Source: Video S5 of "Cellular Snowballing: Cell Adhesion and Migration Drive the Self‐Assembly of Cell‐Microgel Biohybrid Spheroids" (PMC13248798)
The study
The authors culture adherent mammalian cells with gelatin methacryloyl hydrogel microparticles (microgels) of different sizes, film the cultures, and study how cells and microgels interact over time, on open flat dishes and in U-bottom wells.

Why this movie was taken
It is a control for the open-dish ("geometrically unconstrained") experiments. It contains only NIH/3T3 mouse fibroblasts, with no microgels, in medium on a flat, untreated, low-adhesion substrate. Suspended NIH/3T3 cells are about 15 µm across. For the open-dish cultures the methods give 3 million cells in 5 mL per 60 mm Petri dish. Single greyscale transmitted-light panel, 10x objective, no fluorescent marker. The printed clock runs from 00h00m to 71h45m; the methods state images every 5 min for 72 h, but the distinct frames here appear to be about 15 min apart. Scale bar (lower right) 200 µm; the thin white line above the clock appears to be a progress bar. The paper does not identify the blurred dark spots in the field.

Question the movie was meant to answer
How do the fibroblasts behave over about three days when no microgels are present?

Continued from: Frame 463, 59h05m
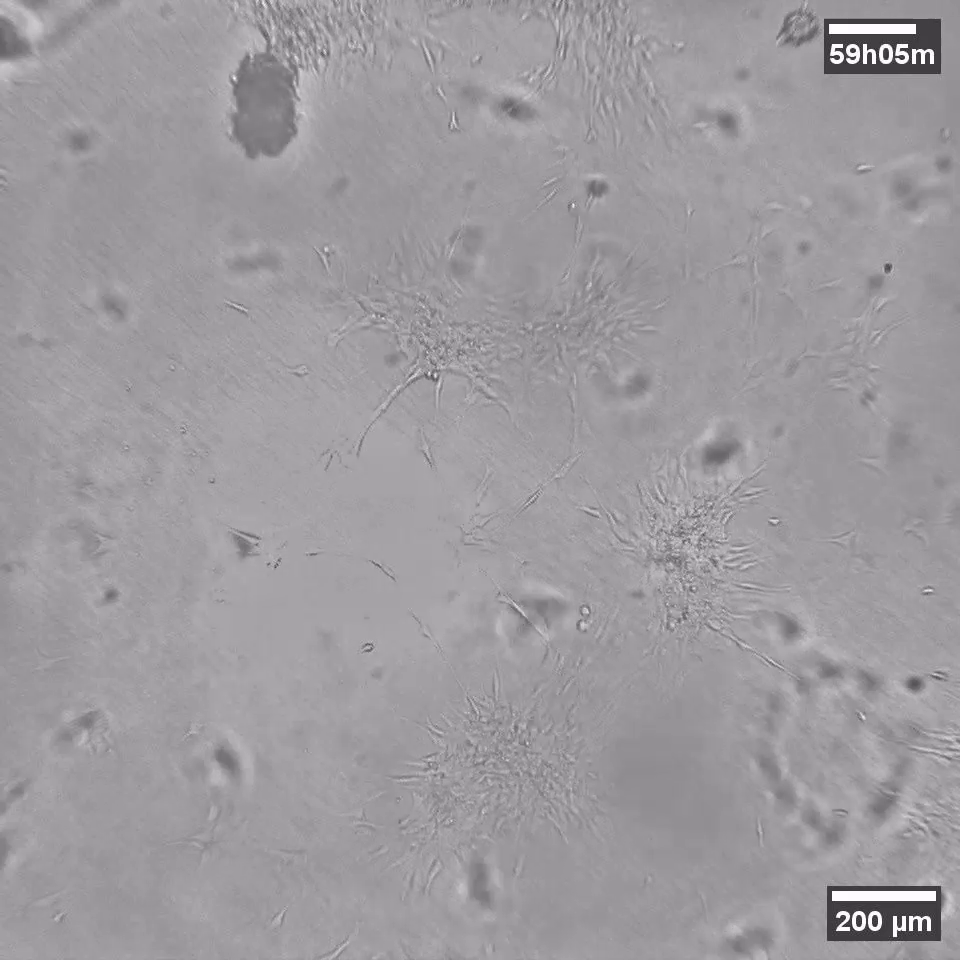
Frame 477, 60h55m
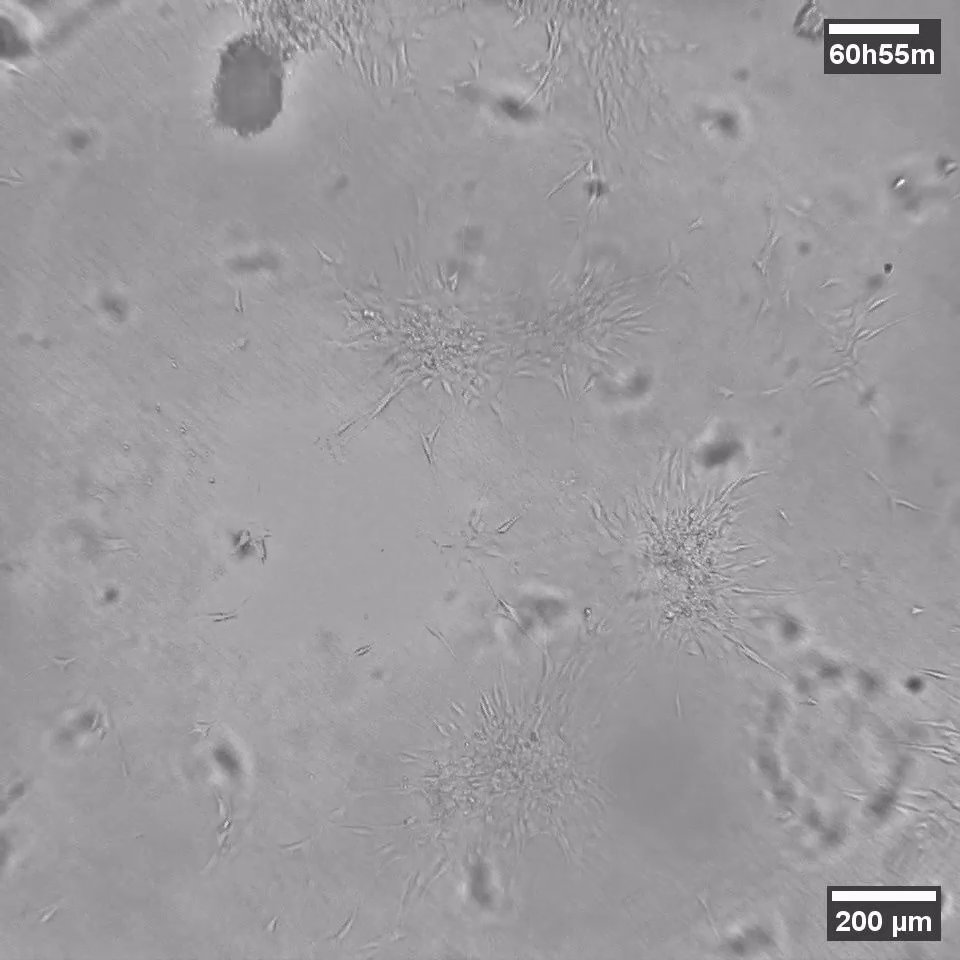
The fibroblasts remodel mostly slowly, but the aggregate's neighbouring sheet slips once more. The fused aggregate smooths its ragged, notched outline and shortens slightly, as expected when cell–cell cohesion and cortical tension reduce exposed surface. Between 60h10m and 60h25m it steps about 35 µm along the sheet edge, while the sheet's flank beside it changes from scattered spindles to a smooth arc. The shared timing suggests that a patch of sheet lost its grip and tension moved the aggregate with it. From 60h00m the aggregate's free end puts out fine processes, and at 60h25m to 60h35m a pointed cell or protrusion; these are gone by 60h55m, so regripping there is brief.

The central pair does the opposite. Spindles refill the scalloped left flank, and its thick curved tether straightens and thins but holds, probably as cells crawl and share the load. The right half's downward strand loses its lower end after 60h35m and shortens. On the left flank, a round cell at 59h40m becomes a cluster of bright spheres at 60h00m, possibly a second division.

The isolated left-hand strand fades to a dash and cannot be seen by 60h35m, but it lies where faint detail has been smoothed away, so rupture remains unproven.

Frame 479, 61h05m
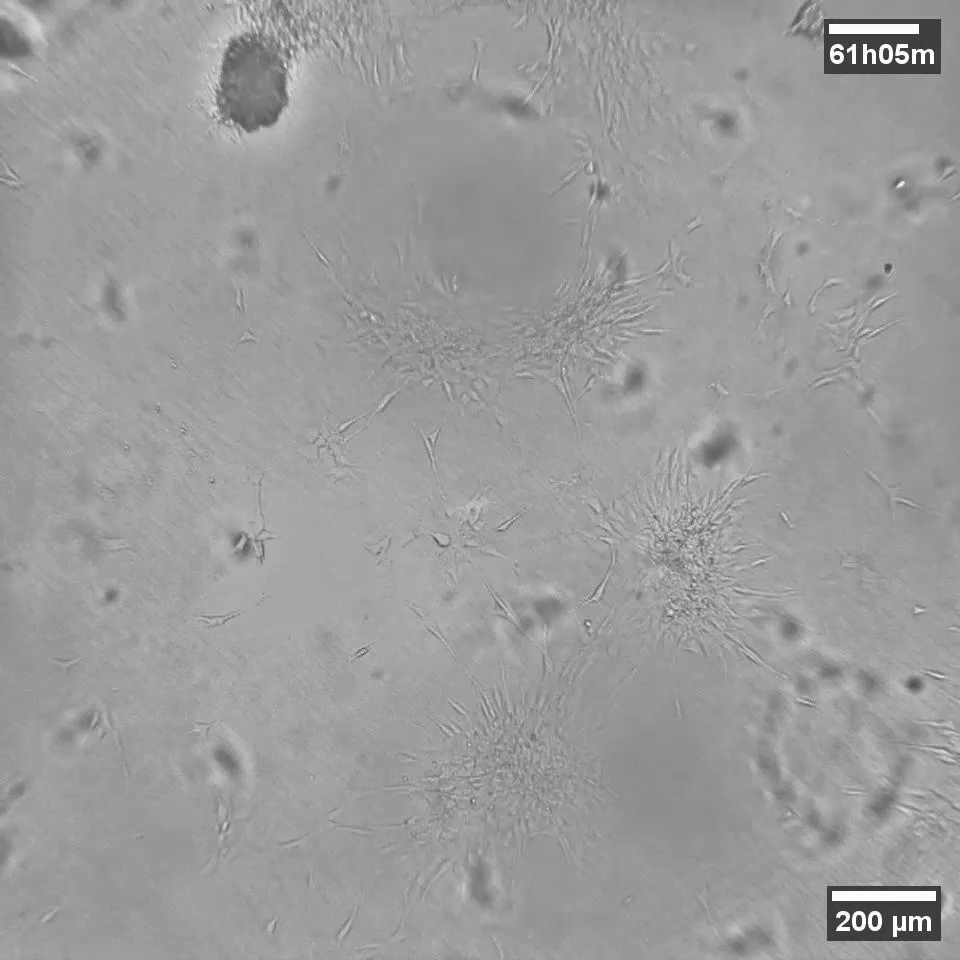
The fibroblasts remain in slow remodelling, and this single step shows no new rupture or jump. The flat nodes hold their ground, and the fused aggregate stays oval beside the top sheet. Fine processes fringe its lower-left rim again, which fits the brief, repeated regripping noted earlier, although sharper contrast there may exaggerate the change.

The clearest candidate for renewed attachment is the central pair's lower tether, whose far end now splays into a tuft of processes. Cells there are probably spreading lamellae and making new integrin contacts, which would share the tether's load.

Several spindle and star-shaped cells appear together between the nodes, too quickly to be mostly arrivals. Many were probably hidden by image smoothing, and a blurred shadow likewise makes the central pair's left core hard to judge. The shortened downward strand below the pair's right half is still in place.

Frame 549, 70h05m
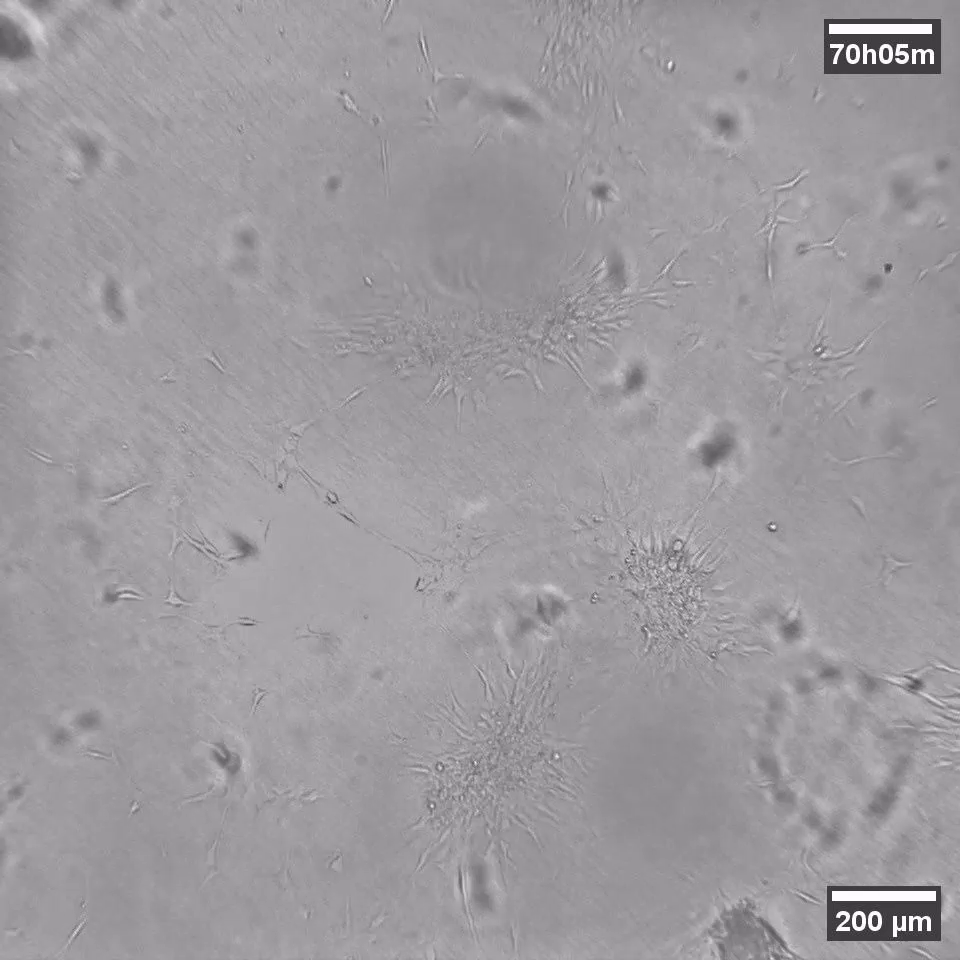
The fibroblasts' contraction has not run down: the fused aggregate is torn from its last visible footholds and pulled out of view. It keeps a fringe of processes through 64h05m and shifts about 50 µm upward by 65h40m, while its rear processes stretch into long, thin legs that still hold at 66h15m. Ten minutes later the aggregate has left the field, along with most of the adjoining sheet, leaving a few spindles behind. Its trailing edge moved at least 140 µm in that time, so the rear footholds probably failed under a pull from beyond the field. Nearby, a round cell becomes two touching spheres by 66h15m and two flattening cells by 66h35m, a clear division. A different dense mass with a spindle-fringed rim reaches the bottom edge from about 66h35m and is well inside by 70h05m, so compaction is not unique to one spot.

The central pair closes its gap by 62h45m and persists as one flat band. Its lower tether separates from the splayed tuft by 62h55m; by 70h05m a chain of spindles again runs toward the right-hand node, probably through migration and end-to-end adhesion. That node shifts about 60 µm and tightens, with shorter spines and more round cells, dividing or dying. Far right, cords gather into a small starburst.

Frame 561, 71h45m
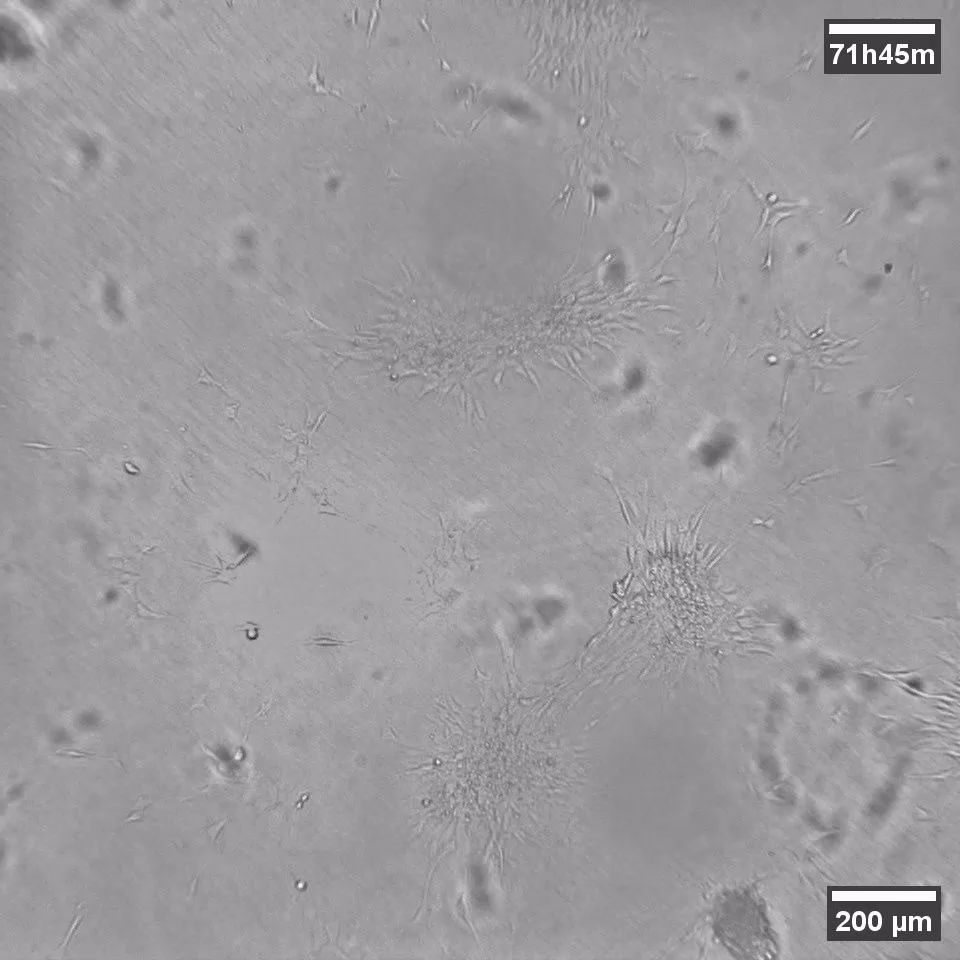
The fibroblasts end the movie still contracting, as tension gathers existing cells into a new link. The band-to-right-hand-node chain thins and breaks up from 70h30m, leaving scattered spindles, so it was short-lived. Between 71h35m and 71h45m, the right-hand node loses its leftward fringe, its flank draws into a dense, beaded edge, and aligned strands now run to the node below centre. A bridge of roughly 200 µm or more is too fast for crawling or outgrowth; released flank cells probably recoiled, pulling weakly visible cells between the nodes taut. The node below centre becomes rounder but stays flat.

The dense mass at the bottom edge advances about 30 µm and rounds up, consistent with internal cohesion exceeding substrate grip. Toward the lower left, a spread, elongated shape of one or two cells draws in by 71h35m and is a single bright sphere beside a thin remnant at 71h45m; it may be entering mitosis or detaching, and no pinching is seen.

So without microgels, the fibroblasts neither stay single nor settle into a stable sheet: they attach, proliferate and form contractile networks that repeatedly tear, with some masses compacting.

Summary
NIH/3T3 fibroblasts balance integrin grip on the substrate against cadherin-type grip on neighbours, with actomyosin tension probably loading both; none of these molecules is labelled. The cells began as round singles (00h00m), gathered into loose clusters within an hour or two, probably by rolling or drift and capture, then increasingly attached as spindles and stars from about 02h15m. Some clusters rounded into smooth balls by 05h45m, but most re-spread by 07h55m. By 16h55m, starburst nodes joined by aligned strands formed a partial network.

The network then coarsened. One sheet collapsed into a dense aggregate by 32h55m, was hauled about as tethers held and failed, recoiled by 51h35m, and jumped about 540 µm with a second aggregate within 15 minutes by 56h45m. The two appeared to fuse by 58h35m and were pulled out of view by 66h25m. Other nodes stayed flat but kept remodelling, sometimes losing whole flanks at once (52h40m). Divisions at 59h05m and 66h15m show that proliferation continued, and links were still forming and breaking at the end.

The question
Without microgels, the fibroblasts do not stay single or form a stable, even sheet. They cluster, attach and spread, build contractile networks, and repeatedly tear and consolidate them; a few masses become compact and apparently three-dimensional, while most visible nodes remain flat.

The movie answers this clearly for visible behaviour in this field: see 00h00m, 05h45m, 16h55m, 43h30m, 58h35m and 71h45m. It answers only partly for mechanism and generality, because force, adhesion proteins and viability are unmarked, one field is shown, and masses cross its edges. It shows that compact aggregates can form without microgels. What microgels change needs the matched cultures: in the companion open-dish movie with medium microgels, cells and particles already form compact clusters by 16h55m, with little flat network between them. In the companion cell-free dish the microgels do not move measurably, so bulk flow is a less likely driver here, although cells are lighter and the dish is a different one.

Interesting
1. Aggregates are loaded slowly, then jump within 10 to 15 minutes (32h55m, 51h35m, 56h45m, 66h25m), twice after long legs had visibly stretched. This could mean network movement is limited by anchor failure rather than contraction speed. Confident in the pattern, less in the cause. Test by laser-cutting cords, inhibiting myosin with blebbistatin, and imaging every few seconds to exclude medium flow.

2. Early rounded clusters re-spread (05h45m–07h55m), but the later aggregate's core did not, despite its rim regripping. Size, secreted matrix or mature contacts could create a compaction threshold. Moderately confident in the contrast; the cause is a guess. Test clusters of controlled size and age on dishes of graded fibronectin, with N-cadherin or fibronectin knockdown.

3. Cells spread within hours on a nominally low-adhesion surface, and later divided. Adsorbed serum or self-made fibronectin may create the footing. Confident in spreading; the source is unknown. Test serum-free medium, integrin-blocking antibodies and fibronectin staining over time, including on ground vacated by recoil.

